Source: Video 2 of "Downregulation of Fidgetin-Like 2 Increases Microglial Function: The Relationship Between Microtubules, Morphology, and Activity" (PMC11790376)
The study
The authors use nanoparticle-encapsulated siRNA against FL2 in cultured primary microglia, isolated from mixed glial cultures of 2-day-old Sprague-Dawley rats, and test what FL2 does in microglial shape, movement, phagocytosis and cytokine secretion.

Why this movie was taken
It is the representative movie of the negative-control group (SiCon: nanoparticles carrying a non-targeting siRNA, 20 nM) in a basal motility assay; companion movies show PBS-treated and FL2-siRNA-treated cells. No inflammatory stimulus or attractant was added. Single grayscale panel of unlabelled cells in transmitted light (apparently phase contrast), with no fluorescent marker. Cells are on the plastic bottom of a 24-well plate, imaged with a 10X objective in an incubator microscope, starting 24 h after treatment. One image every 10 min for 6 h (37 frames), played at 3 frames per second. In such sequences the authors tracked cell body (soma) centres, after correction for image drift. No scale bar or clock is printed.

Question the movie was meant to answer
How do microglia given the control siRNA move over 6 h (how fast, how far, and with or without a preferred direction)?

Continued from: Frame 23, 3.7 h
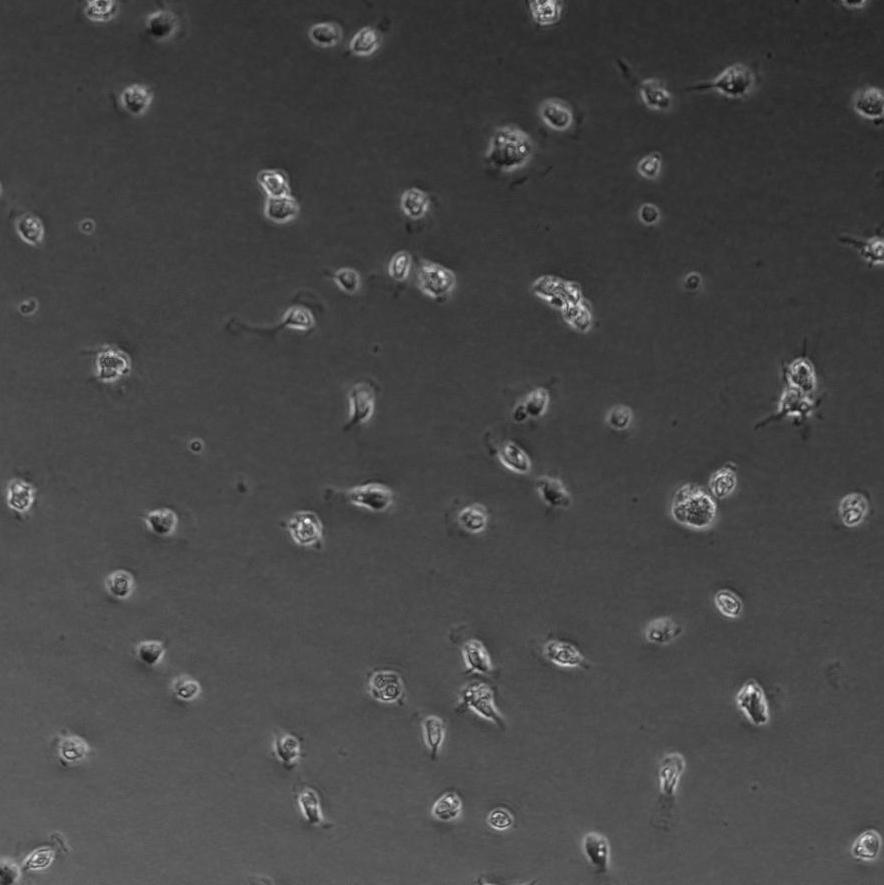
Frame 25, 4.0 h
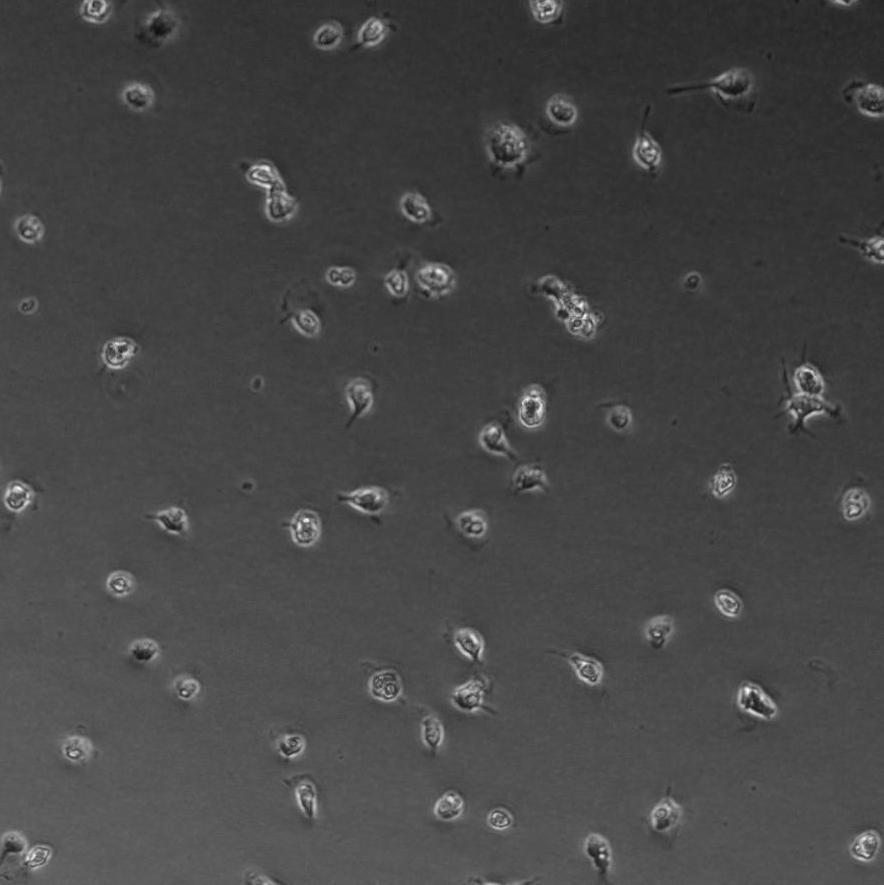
The microglia are switching front and rear within tens of minutes, which limits how far each burst carries them. The columnar cell at bottom right crawls more than a body length back over its wispy tail by 3.8 h, leaving a thin process on the opposite side. What I called the rear therefore became the front, and the cell has again returned to its other stop. The strand with the swollen tip was an unproductive probe: it shortens and forks by 3.8 h and is gone by 4.0 h, while its soma barely moved. A faint fan appears on another side, probably fresh actin protrusion.

Elsewhere, processes lead cells onto others. An upper-right cell turns its process toward a small bright neighbour that had not moved since the start, and by 4.0 h its soma sits there with no second outline. Uptake of a dead or dying cell would fit a phagocyte, but overlap or detachment remain possible. The merged body at left has likewise become one rounded cell by 3.8 h, little larger than a single cell.

The small spindle cell near the large granular microglia, attached since the start, is replaced at 4.0 h by a bright two-lobed body without a process, so it may have rounded up to die or divide. A second two-lobed oval, over a central cell, could be overlap, internal vacuoles or division. The large granular body vanishes, supporting drift.

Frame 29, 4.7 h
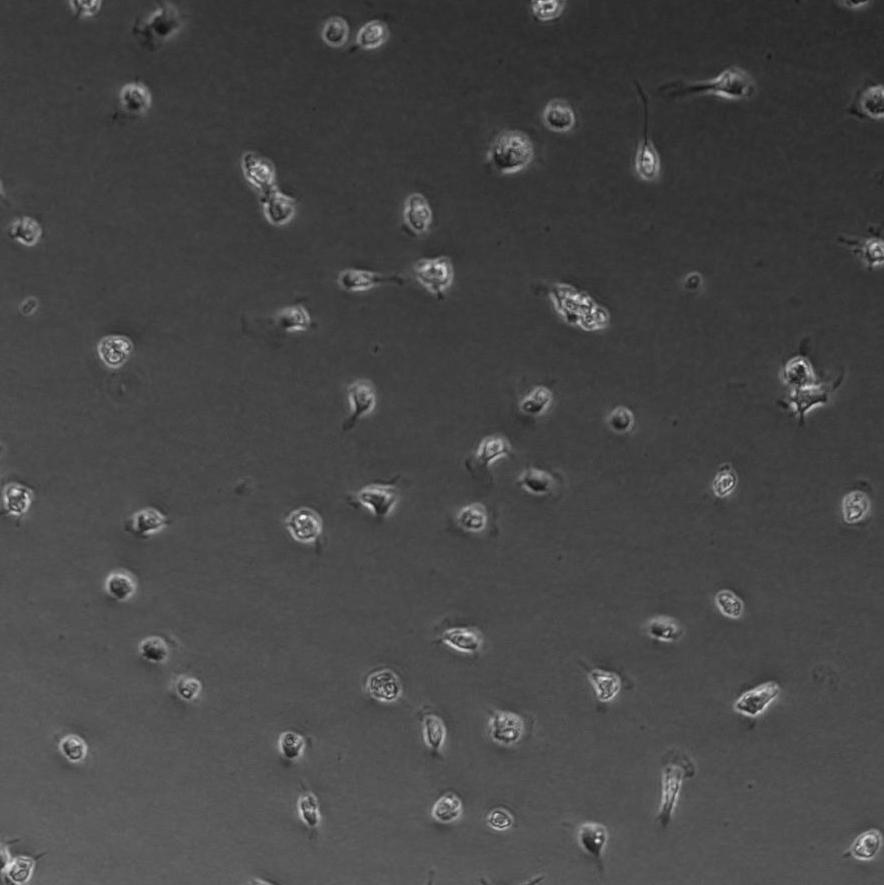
The microglia again mix real travel with unproductive probing, and process length predicts travel poorly. The small microglia beside the central granular cell extends a process away from it by 4.2 h, then pulls its soma along that line by 4.5 h, leaving a trailing process toward its former partner. It now occupies the site of the small spindle cell that had rounded into a two-lobed body. That body disappears as the process reaches it and leaves no daughter pair, so the spindle was lost, either taken up or washed off; division is unlikely.

A lower-centre cell points a process obliquely at 4.5 h and moves its soma at least a body length that way within 10 min, rounding up afterward. The columnar cell near the bottom right stretches behind a broad, faint front on a different heading, tail behind, setting out once more along its usual line.

By contrast, an upper-right cell lengthens its thin process without pulling its soma along, and the large granular microglia spreads a thin lamella at 4.3 h that it has withdrawn by 4.7 h.

The bright two-lobed oval is replaced by one smaller cell, with no daughter pair, favouring a loose overlying cell over division.

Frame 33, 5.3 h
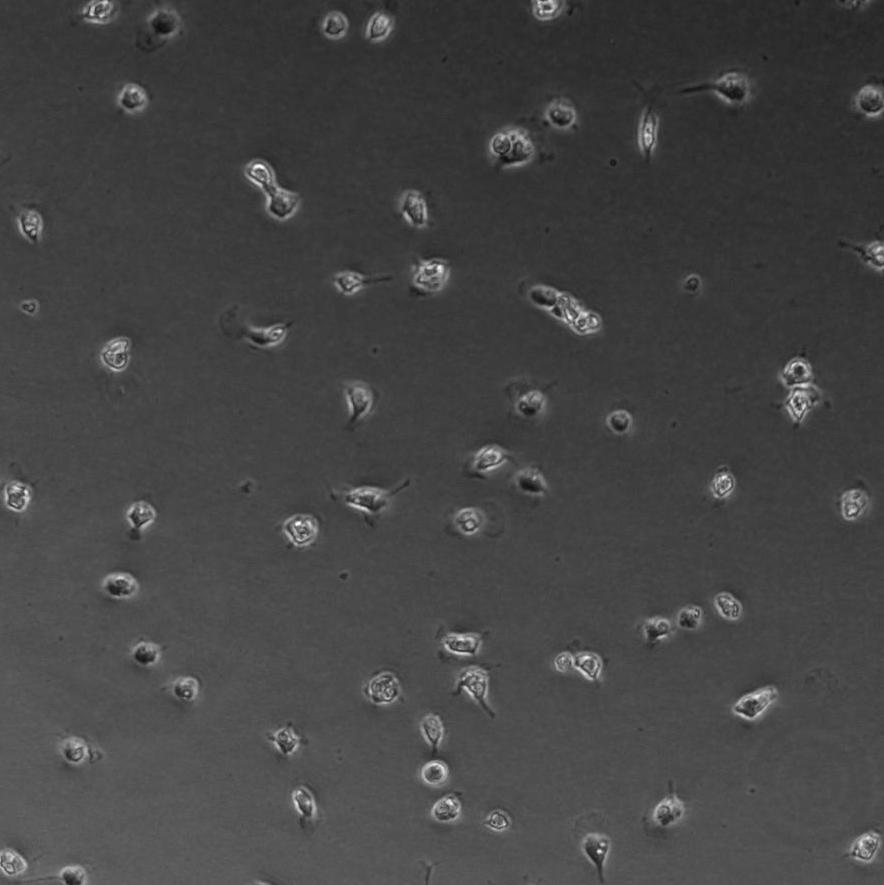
The microglia are turning some stalled polarity into travel. The upper-right cell whose long, thin process grew without travel keeps it through 5.0 h. At 5.2 h the tip splays and appears to touch the process of the long-process cell, and by 5.3 h the soma has moved about a body length along it while the process shortens. That process was its front after all, so extension and pulling can be separated by tens of minutes. Contraction probably waited for a firm grip, and the contact may have helped. Left of centre, the cell that withdrew its strand broadens a faint fan by 5.2 h and shifts its soma toward it, along the line it has used before.

The columnar cell near the bottom right reverses again: its broad front is withdrawn by 4.8 h, a fan forms at the former tail by 5.2 h, and its soma then moves that way, leaving a thin rear process at its usual stop. A lower-centre granular cell elongates at 5.2 h, then crawls over a body length on the opposite heading, tail behind.

Three round bodies appear beside other cells at 5.3 h, probably settling. A ring-like profile in the large granular microglia could be a vacuole, uptake or an overlying cell.

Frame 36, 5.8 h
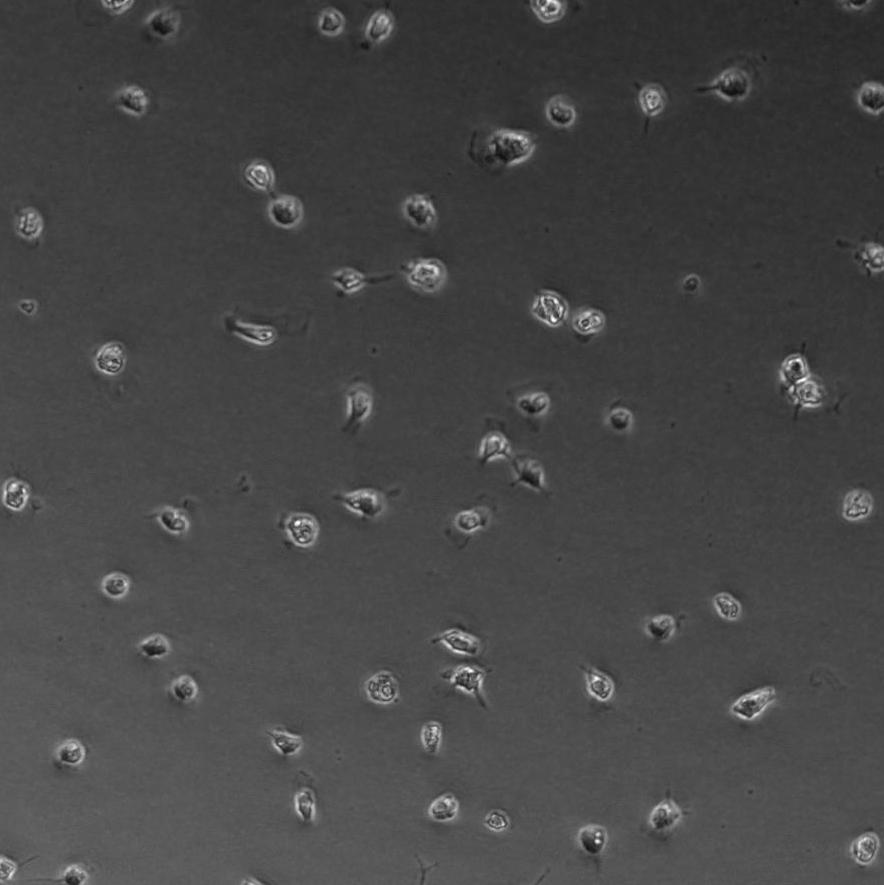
The microglia still alternate short pulls with local re-shaping, without a common heading. The upper-right spindle pulls its soma toward its upper process by 5.5 h and then compacts, leaving a thin tail opposite. The place where it had covered its small, immobile neighbour is now empty, so that body was not simply lying beneath it: it was taken up, carried along or had come off. At left, another cell waits until 5.5 h, then jumps about a body length on a different heading by 5.7 h.

The multi-lobed chain right of centre bends, resolves into two touching bodies by 5.7 h and parts by 5.8 h. It had formed from separate cells between 3.3 and 3.5 h, so this is overlapping or adhering cells coming apart rather than division. Two central neighbours do the opposite, apparently linking by a thin process.

The large granular microglia loses its ring-like profile by 5.5 h, favouring an overlying cell or transient vacuole over lasting uptake, then spreads a lamella with little soma travel. The three round bodies I thought were settling had all gone by 5.5 h, so they were more likely drifting. A compact right-hand cell also vanishes, probably detached.

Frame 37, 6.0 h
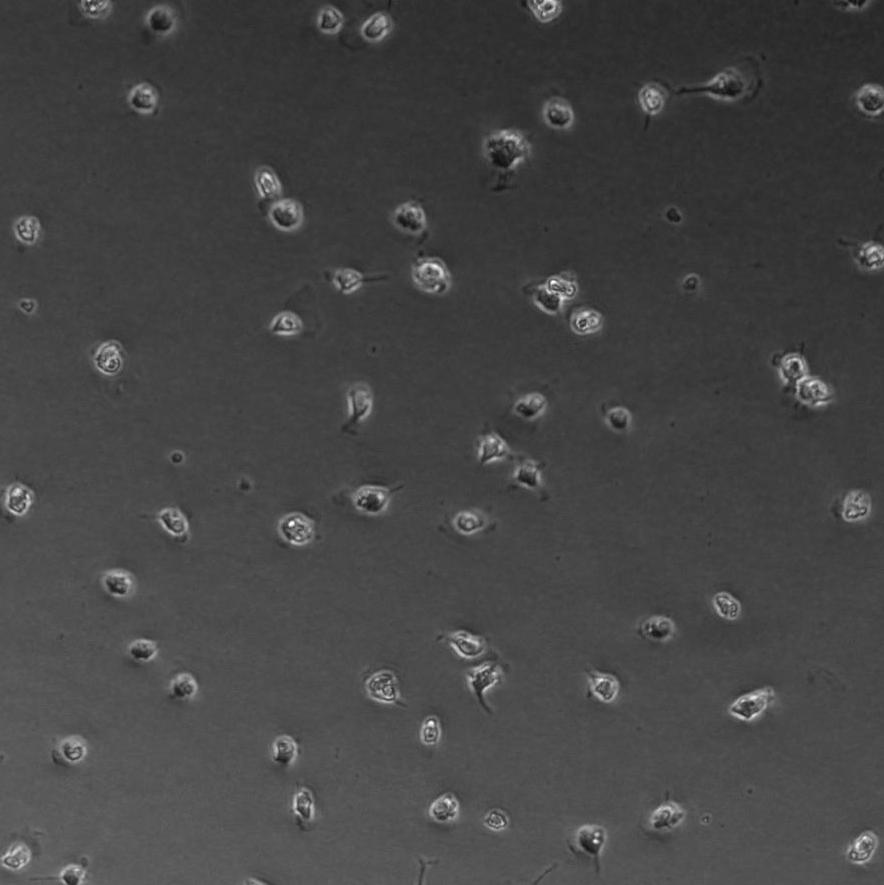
The microglia end the 6 h still probing and pulling independently. The left-hand cell that had been moving behind its fan reverses once more: a faint fan forms on its other side by 5.8 h, its soma moves about a body length that way, and the old front is drawn in, so it ends compact and close to where it started. The large granular microglia again re-polarises without travelling: its side lamella is gone and a short process with a spread tip has formed below.

The long-process cell broadens a fan while its opposite thin process lengthens to reach the spindle that moved up beside it. Its soma barely moves, so this is probably outgrowth rather than a stretched tail.

One partner from the parted chain is now a darker, flattened cell under a bright two-lobed body. Dark and bright parts were already distinct there at about 3 h, so overlapping cells fit better than division. Two small dark bodies appear in open space, probably drifting.

Repeated reversals and differing headings fit undirected, confined wandering. Among cells followed throughout, half end within about a quarter of a soma width of their start, with no shared direction; any FL2 effect needs the companion groups.

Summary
Microglia crawl by extending an actin-driven front, gripping the substrate and pulling the soma after it by contraction. Here, without any attractant, they repeated this cycle in short, independent bursts that mostly cancelled out. From 0 to 1.2 h, cells pushed out and withdrew processes, and a few moved about a body length within 10 to 20 min. Later, jumps alternated with pauses and reversals. Two cells shuttled between the same two stops, 1 to 2 soma widths apart: the bottom-right columnar cell was at its far stop at about 1.2, 3.5 and 5.0 h, and the left-hand fan cell at 1.3, 3.0 and 5.8 h, each returning afterward. Two large cells overlapped by 1.2 h, stayed bridged at 2.3 h and had parted by 2.5 h. Crawling cells covered immobile ones at 3.5 h (left) and 4.0 h (upper right), after which one cell remained. Some attached cells rounded up and were lost, and loose round cells came and went throughout. Most cells kept probing to the end, so treatment did not abolish motility, but the movie cannot show FL2 levels or molecular activity.

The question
Largely answered, in soma widths rather than micrometres. Of 35 cells followed for all 6 h after drift correction, half ended within about a quarter of a soma width of their start and about nine in ten within one; the upper-right spindle travelled about two. Only about 6% of 10 min steps in tracks of 2 h or longer exceeded two-thirds of a soma width. Root-mean-square displacement rose about threefold between 10 min and 6 h, where an unconfined random walk would rise sixfold. The mean displacement vector did not differ from zero, so no preferred direction is evident. Tracks kept for 6 h favour cells that stay put, and outline changes add to short steps. The same measurement on the PBS and FL2-siRNA movies gave overlapping ranges; one movie each cannot establish a treatment effect. Limited travel is usual for microglia on glass or plastic (PMC4585148).

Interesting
1. Some microglia shuttle along a fixed line instead of wandering (fairly sure for two cells). The process left at one end may stay attached and guide the return, or a substrate track may remain. Imaging adhesions live, cutting the rear process, and comparing plastic with softer or laminin-coated surfaces would separate these.

2. Process growth and soma movement are separable (fairly sure). The upper-right spindle held its process for about an hour and moved only when its tip appeared to touch the long-process cell at 5.2 h, whereas that neighbour kept its own process for 6 h with little travel. Grip, contraction, microtubule stability or the contact itself may gate pulling; one encounter could be chance. Image tubulin and adhesions with low-dose blebbistatin or nocodazole, and compare many approaches with randomised tracks.

3. Two encounters look like possible uptake of immobile cells (low confidence). The target hardly moved for over 3 h, two outlines became one smaller than their sum, and at upper right the target's site was empty once the crawler left. Overlap or detachment could do the same. A pH-sensitive label on dying cells plus a membrane dye would decide.

